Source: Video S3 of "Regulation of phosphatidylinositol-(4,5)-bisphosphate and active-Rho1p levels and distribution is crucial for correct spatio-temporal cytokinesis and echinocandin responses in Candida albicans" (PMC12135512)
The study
The authors use fluorescent protein tags and live-cell confocal imaging to study the membrane lipid PI(4,5)P2 and cell division proteins in the yeast C. albicans. They compare wild type with mutants lacking INP51, which encodes a PI(4,5)P2 5-phosphatase, or IRS4, which encodes its binding partner, and also test the antifungal caspofungin.

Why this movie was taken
It follows Myo1p, the type II myosin heavy chain of the actomyosin ring, without drug treatment. Clips run one after another with title cards. Parts a and b: wild-type cells, green is Myo1p (Myo1-GFP). Part c: irs4 or inp51 mutant cells, green is PI(4,5)P2 (PH domain-GFP) and red is Myo1p (Myo1-RFP). So green changes meaning between parts. Which mutant is shown is not certain. The tagged proteins are expressed from the ADH1 promoter. Cells are stuck to a glass-bottom dish in YPD medium on a heated stage. Frame interval and scale are not stated.

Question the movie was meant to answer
Where is Myo1p over time in wild-type cells, and in the mutants where is it relative to PI(4,5)P2?

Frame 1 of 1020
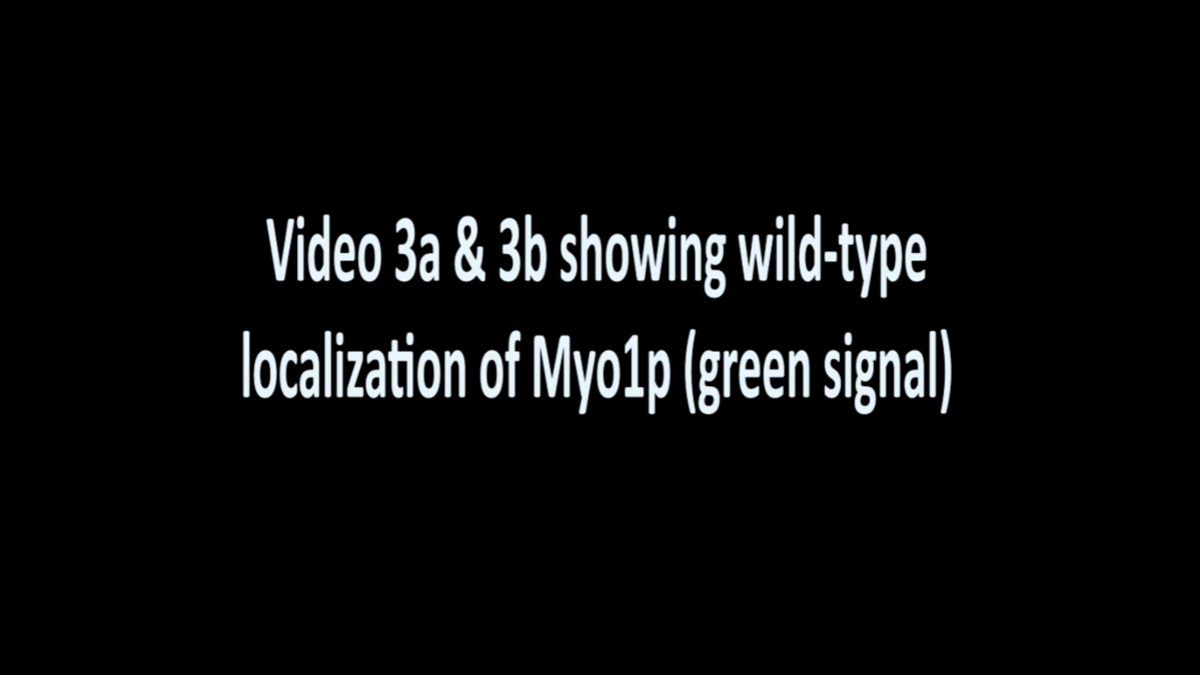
Candida albicans yeast cells divide by budding, and Myo1p, the heavy chain of type II myosin, is central to how each bud is cut off from its mother. In budding yeasts generally, septins mark the bud neck, Myo1p gathers there with its light chains, and actin filaments join late in the cycle to form a contractile ring. The ring then closes as chitin synthase lays down the primary septum behind it, so constriction and wall building depend on each other. PI(4,5)P2, a lipid of the inner plasma membrane leaflet, helps anchor septins, formins and other cortical proteins. Inp51p removes its 5-phosphate, with Irs4p as binding partner, so losing either could let the lipid build up in the wrong places and perhaps draw division proteins with it.

The movie first sets the wild-type baseline, then asks whether Myo1p in a mutant follows PI(4,5)P2. Because the ADH1 promoter drives the tagged Myo1p, its level need not follow the native cell-cycle pattern, and some diffuse cytoplasmic signal would not be surprising.

No cells are shown yet: this title card only announces wild-type Myo1p in parts a and b, so their division state is still unknown.

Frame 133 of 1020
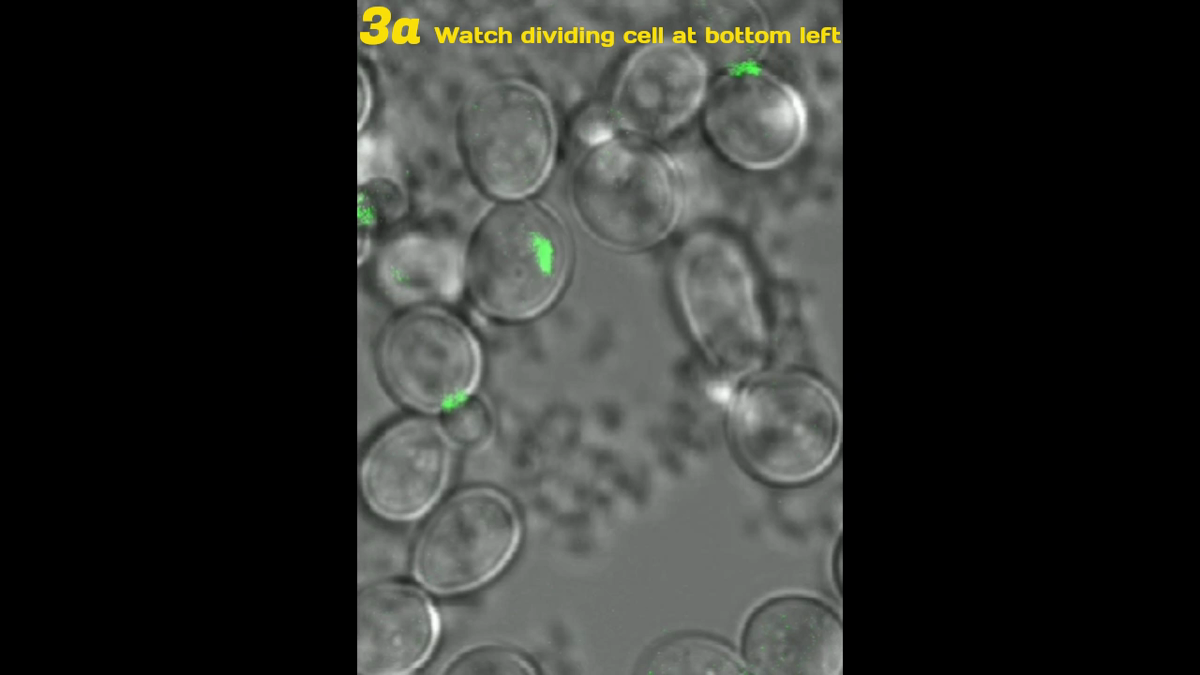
Wild-type cells are holding Myo1p in compact cortical patches, most clearly where a bud meets its mother. In the left-hand chain, one mother carries a small bud with Myo1p concentrated at their neck. Such a small bud is well short of cytokinesis, so this Myo1p is probably a scaffold held by septins, awaiting the actin and mitotic-exit signals that allow contraction. In other budding yeasts, too, Myo1p reaches the neck long before the ring closes.

Another cell near the upper edge has a Myo1p band where it meets a fainter neighbour, probably a second neck. The large patch within a round cell's outline could be a neck or new bud site facing up or down, though an internal aggregate is possible.

Many cells show almost no Myo1p, and diffuse signal is slight despite the ADH1 promoter. Local recruitment therefore probably sets the pattern, although display thresholding or the focal plane could hide weaker pools. No constriction can be judged yet.

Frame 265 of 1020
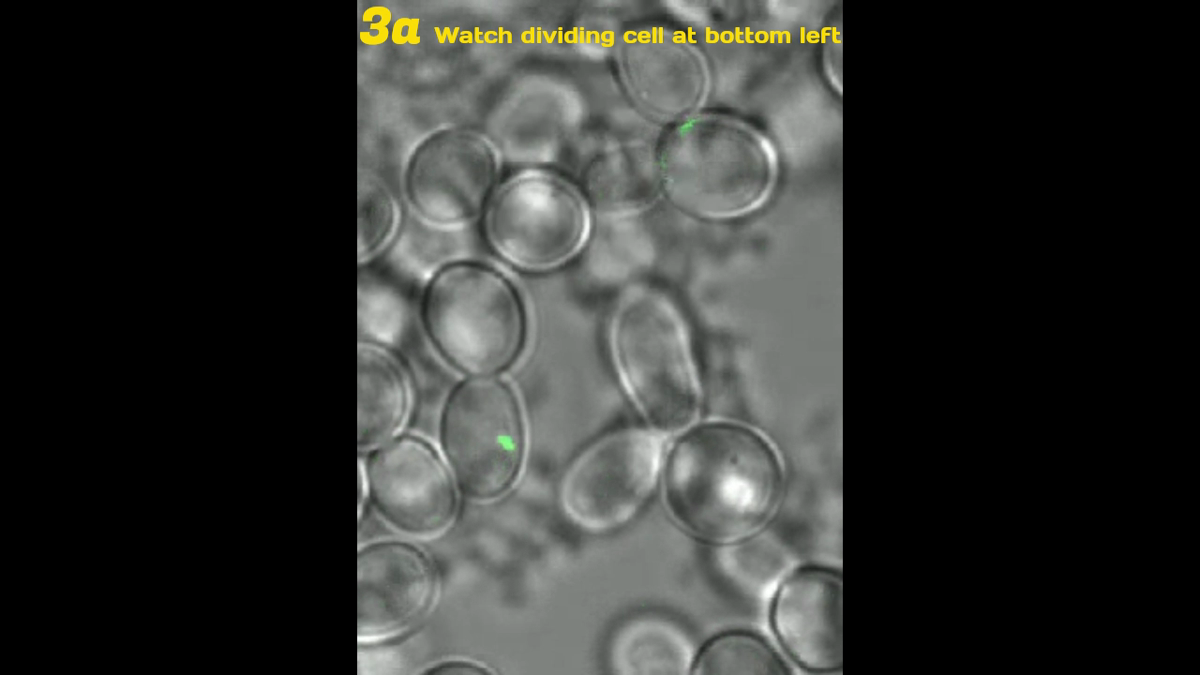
Buds in this field are growing while Myo1p occupies both the necks and more mobile sites. In the chain, the small bud enlarges while Myo1p stays at its neck, then fades there. This fits early recruitment rather than constriction.

The round mother above loses its large Myo1p patch in a single step, just before its bud comes into focus with Myo1p at the neck and as a compact spot at the tip. The bud was already a haze below focus and lies away from the patch, so the patch was probably not marking its neck or site. It may have moved into the bud, but the focal change hides any transfer. Tip Myo1p is unexpected for a pure ring protein; it may reflect bud-tip polarity factors or excess tagged protein.

By now the neck band is gone, while the bud's spot persists and has left the tip for mid-bud. The band kept nearly the same width until it vanished between two images, so rapid disassembly is possible, but gradual closure was not seen and a focal shift could contribute.

In the upper pair, a bright Myo1p cluster leaves the junction and moves into the upper partner, while a dot stays behind. Myo1p also gathers on the lower cell's side wall, where a hazy bud later appears, so a new neck is marked before its bud is visible.

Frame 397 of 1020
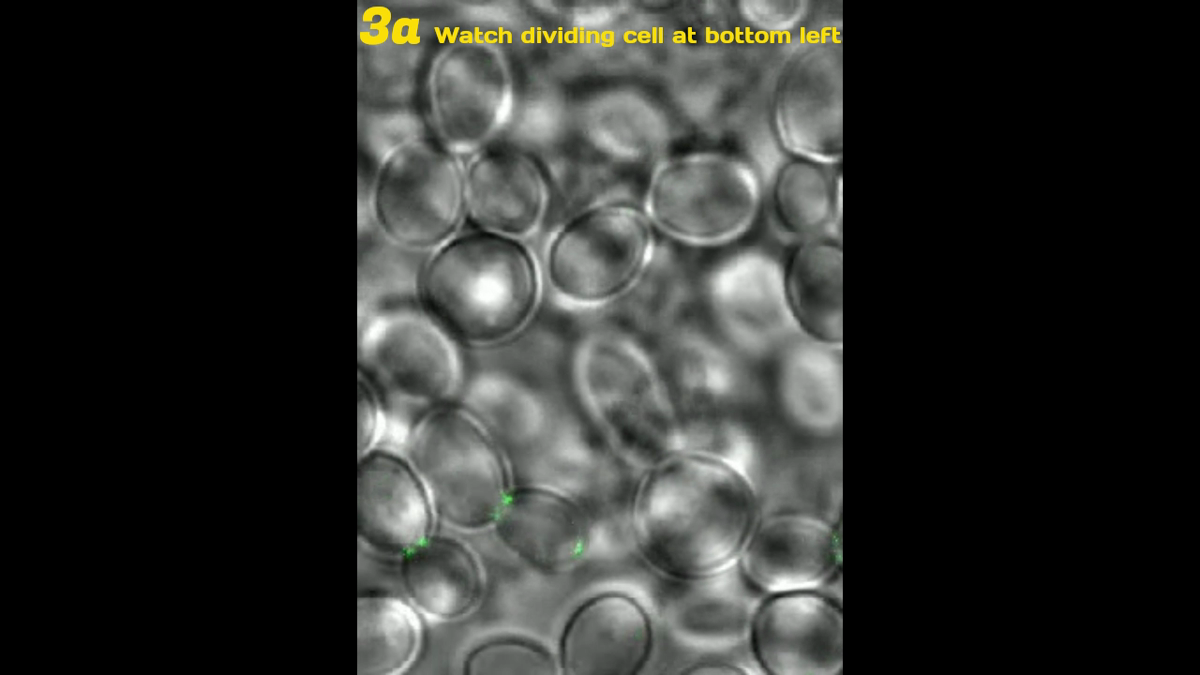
The daughter cell is finishing one division and beginning its next, and Myo1p now forms two distinct pools. The compact patch moves from mid-cell to the pole facing its mother, holds there for a few images, then shifts to the side wall, while the mother goes out of focus and the pair probably separates. Meanwhile faint Myo1p marks the opposite pole before any bud is visible. The patch then leaves the side wall and joins that site, and a bud emerges with the patch at its tip and fainter Myo1p at its neck. The bud site is therefore marked first and receives the mobile patch second.

That itinerary resembles polarized transport in other budding yeasts, where type V myosin carries cargo along actin cables to the bud tip, to the neck around cytokinesis, then to the next bud. The patch may therefore be a mobile cluster of excess tagged Myo1p, rather than the newly assembled tip pool I proposed.

As the bud enlarges, the neck band strengthens into paired edge dots, as expected of a ring seen side-on, then stays fairly steady. The tip patch dims, almost disappears and rebounds, so much of its loss is probably focal. A neighbouring bud also emerges from a pole already carrying Myo1p, but without an obvious tip patch, and neither ring has clearly constricted.

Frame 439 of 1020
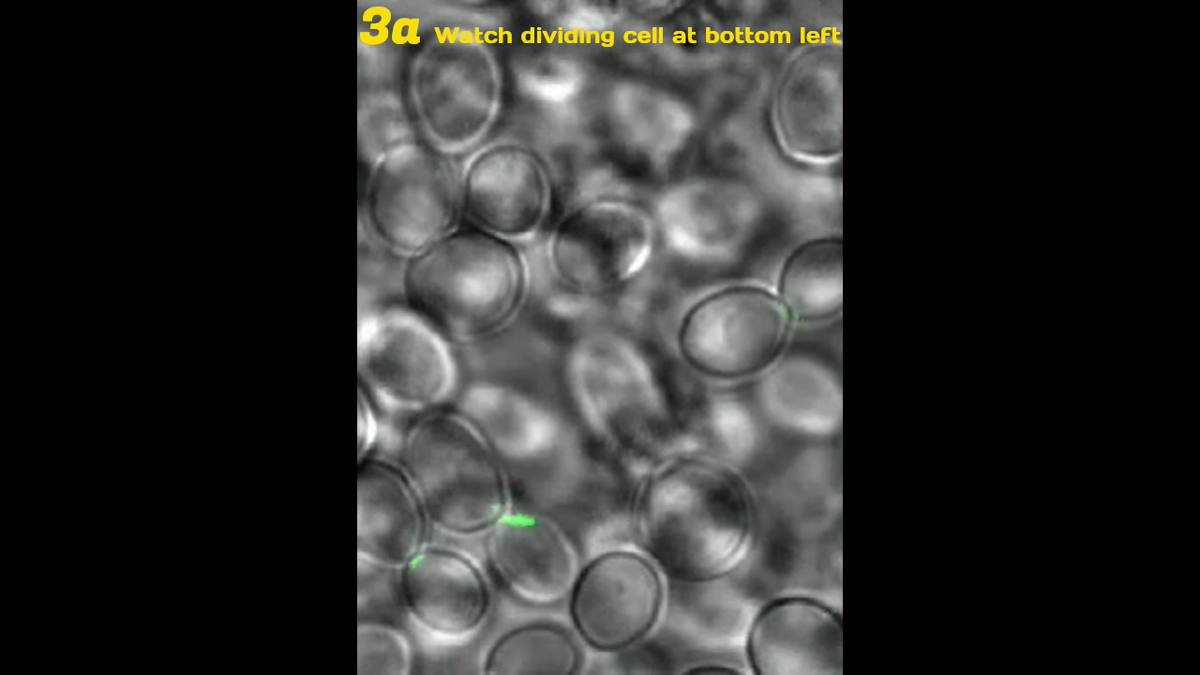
The dividing cell appears to be turning its polarity from bud growth toward the neck. Myo1p's compact patch leaves the bud tip, passes through mid-bud and arrives as a bright, elongated streak on the daughter side of the neck. This repeats the tip-to-neck journey of the previous cycle and strengthens the mobile-cluster idea. In other budding yeasts, actin cables and secretion refocus on the neck around cytokinesis, so type V myosin probably helps carry the cluster, though cortical sliding is possible.

The original neck band weakens to a faint dot before the patch arrives. That could reflect ring narrowing and disassembly, but the streak lies beside the dot, so its brightness should not be read as a stronger contractile ring. The daughter also pivots slightly at the neck, which might mean the joint is loosening.

In the neighbouring bud, paired neck dots give way to one compact spot, consistent with constriction. Elsewhere, a rotating pair's neck Myo1p brightens and fades, probably through focus changes.

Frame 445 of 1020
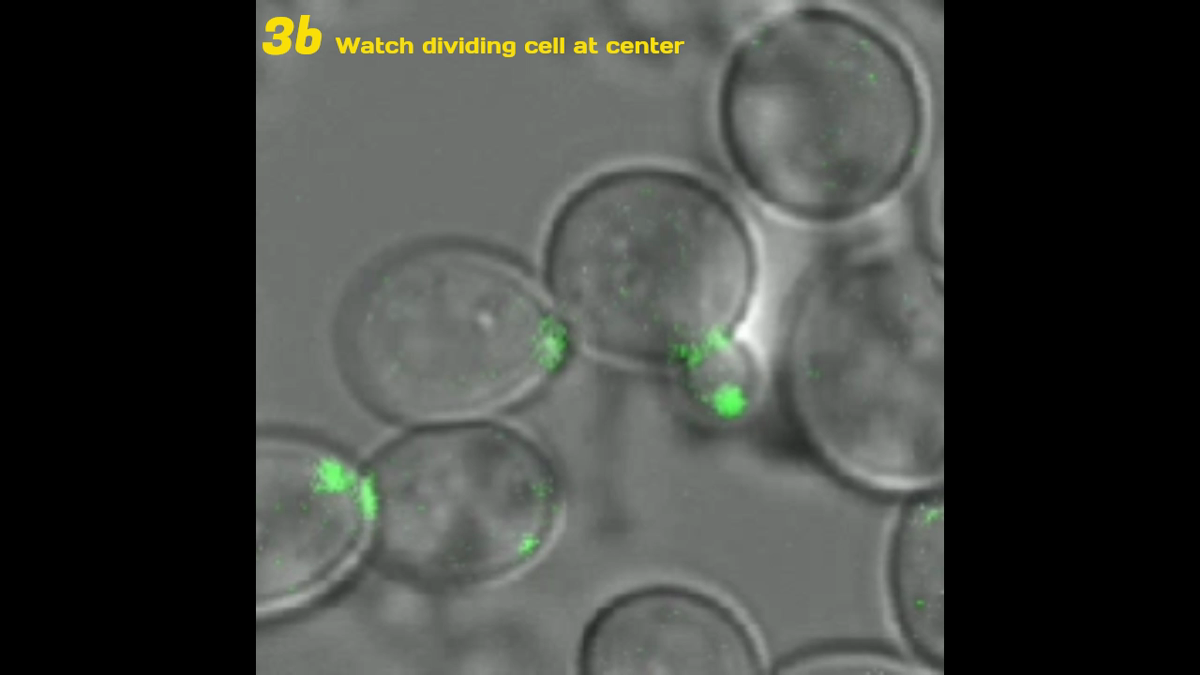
Wild-type cells in this new clip again hold Myo1p in two pools, so the neck-plus-patch arrangement of part a was not a quirk of one lineage. These are different cells, so differences from the last frame are not movement.

The central mother has only a small bud, yet Myo1p already sits in clusters across their neck and in a brighter patch near the bud tip. The neck pool is probably an early, septin-held scaffold. The tip patch suggests Myo1p also travels with bud-growth polarity, though ADH1-driven excess could still explain it.

In the lower pair, a flat Myo1p band lies at the junction with a separate patch beside it in one cell, resembling the late arrangement in part a. The cell touching the central mother carries Myo1p at its tapered pole. It may be an earlier daughter with a division remnant or a prospective bud site there; one frame cannot decide.

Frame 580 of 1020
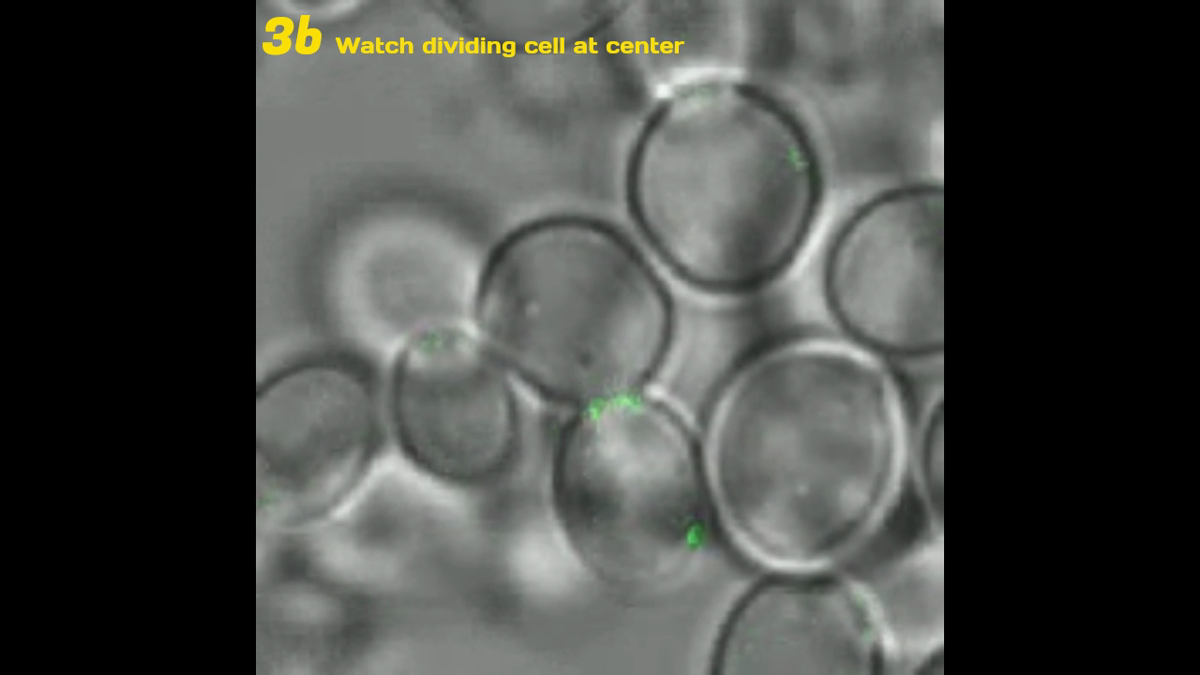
The central bud has grown from a small sphere to nearly its mother's size while Myo1p has stayed spread across the neck. That band keeps roughly the same width, so growth and ring closure are separate steps: Myo1p is in place early but has not constricted, probably because septins hold it there until mitotic exit. The bud's other Myo1p pool stays near the tip, repeatedly fading and returning as focus shifts, and is now small and on the side wall. It has not reached the neck.

The tapered pole of the adjoining cell now proves to be a bud site. Myo1p spreads there, resolves into a hollow, tilted ring, and a bud enlarges beside it, so recruitment precedes visible emergence. This new bud shows no obvious tip patch, suggesting that the patch is not required for bud growth. The later fading of its ring coincides with the mother leaving focus.

The lower pair repeats the cycle-to-cycle handover of part a. Myo1p caps the far pole of one cell, while a separate compact cluster appears inside that cell near the old junction. The inner cluster then disappears as a Myo1p streak appears in the bud emerging from the capped pole. The cluster has probably been carried to the new bud, although the crossing falls between two images.

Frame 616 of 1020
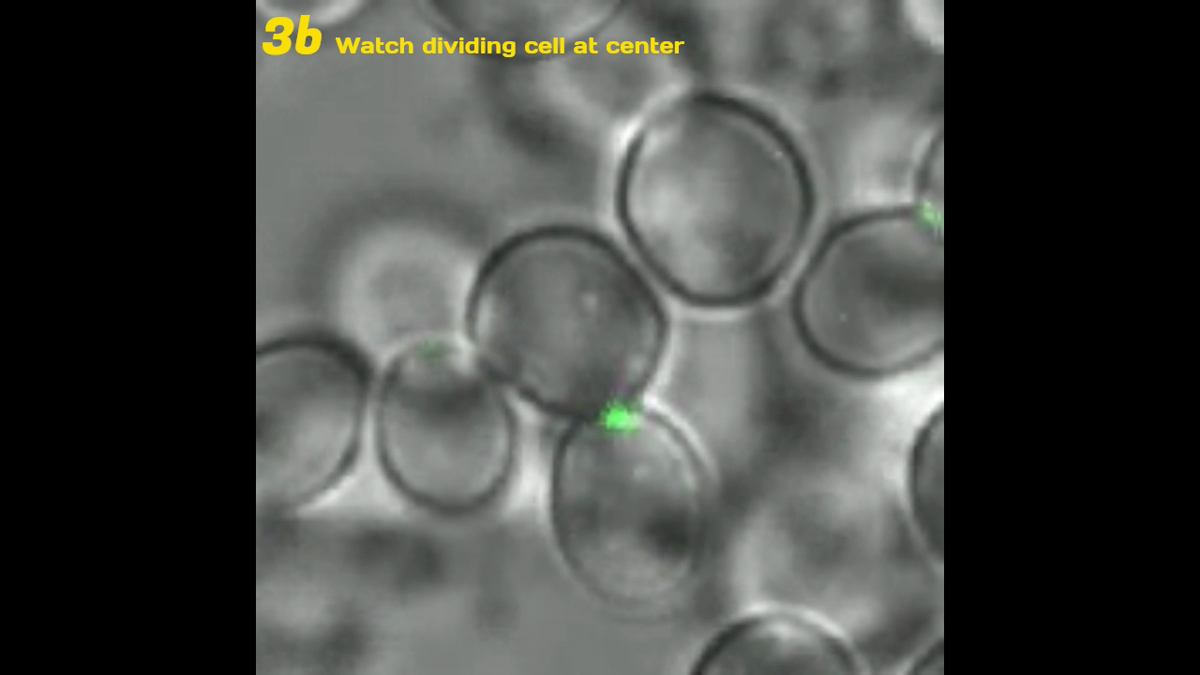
The central cell is redirecting its bud pool of Myo1p to the division site, repeating the order seen in part a. The patch brightens again on the daughter's side wall, so its earlier dimming was probably focal. It edges toward the mother, then leaves the wall and appears as a bright cluster on the daughter side of the neck, which compacts against the junction. The slow start and quick finish suggest a switch: around mitotic exit, actin cables probably refocus on the neck and type V myosin carries the cluster there. Capture from a dispersed pool is possible, since the crossing itself is not resolved.

The original neck band shortens and fades to faint dots before the patch arrives. That fits ring contraction and disassembly, though the arriving cluster hides the final stage. Its brightness therefore probably marks delivered Myo1p more than a closing ring. The neighbouring bud keeps its faint neck Myo1p without such an arrival, consistent with being earlier in its cycle.

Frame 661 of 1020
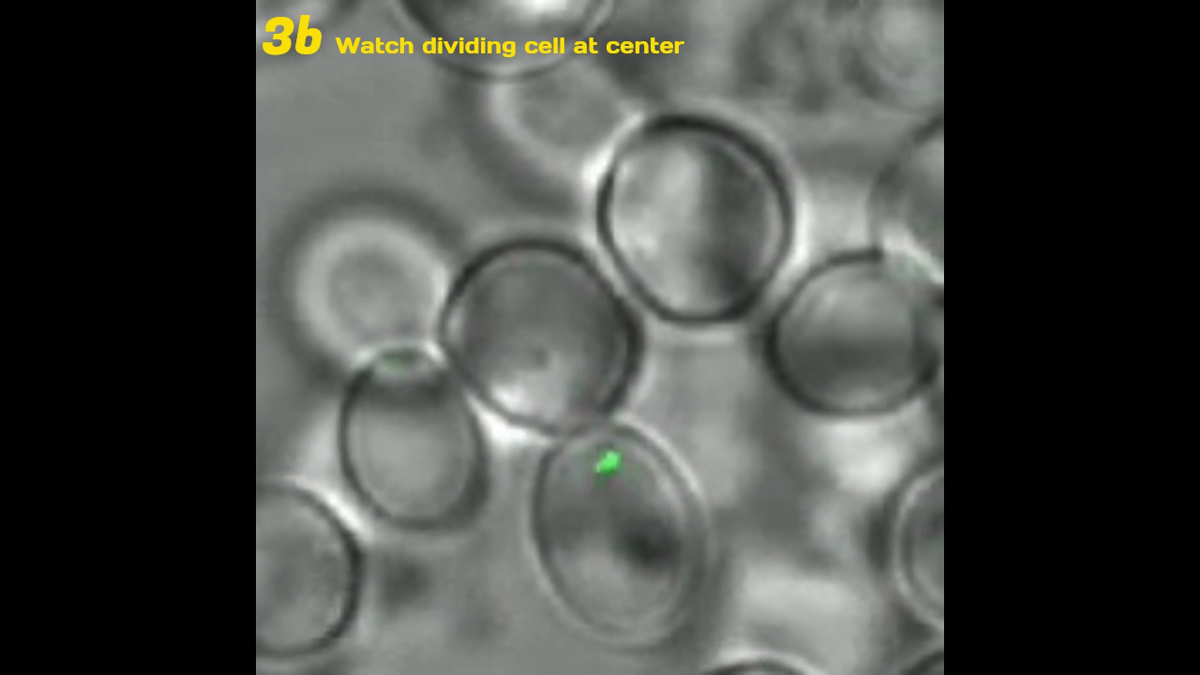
The daughter now appears to release the Myo1p cluster from the division site and keep it. The cluster holds at the neck for about half the interval, tightening to a compact spot, then loosens as it moves inward and is compact again a short way inside the daughter. The mother has no visible share and no Myo1p remains at the junction, so the original ring is probably disassembled or too faint to see.

That departure supports a mobile cluster beside the ring, as in part a, where a cluster was also left in the daughter. Polarity at the neck probably ends after septation, freeing cargo from actin cables focused there. A collapsed ring remnant pulled inward could contribute. The pair still touches, so cytoplasmic closure may precede wall separation, though this movie cannot show membrane sealing.

The neighbouring bud keeps a faint, tilted neck ring throughout, so the loss at the central neck fits that cell's own cycle stage. The pair on the far side holds a broad neck band until the last image, when it nearly disappears as its partner changes focus; that change cannot be read as closure.

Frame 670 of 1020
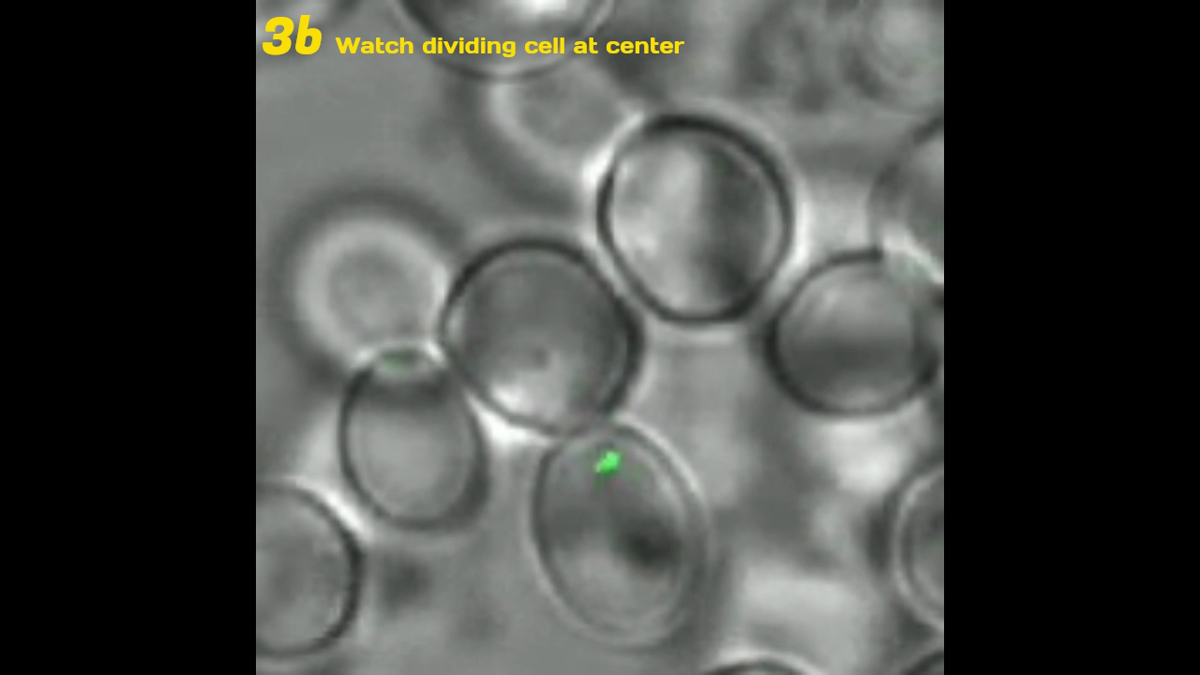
The cells show no measurable progress over this short interval. The daughter still holds its compact Myo1p cluster just inside the former neck, the junction with the mother has no visible Myo1p, and the neighbouring bud keeps its faint, tilted neck ring. Even cell outlines and internal texture are unchanged, so this is probably the clip's last image being held, and the stillness should not be read as the cluster becoming anchored.

Part b therefore ends with one division apparently finished at the level of the Myo1p ring, but without visible separation of the two walls or a new bud on either cell. Whether this cluster would travel to the daughter's next bud site, as in part a, remains untested here. For the mutants, the wild-type baseline is a septum-site Myo1p pool that stays at the neck until late in the cycle, plus a mobile cluster that visits it.

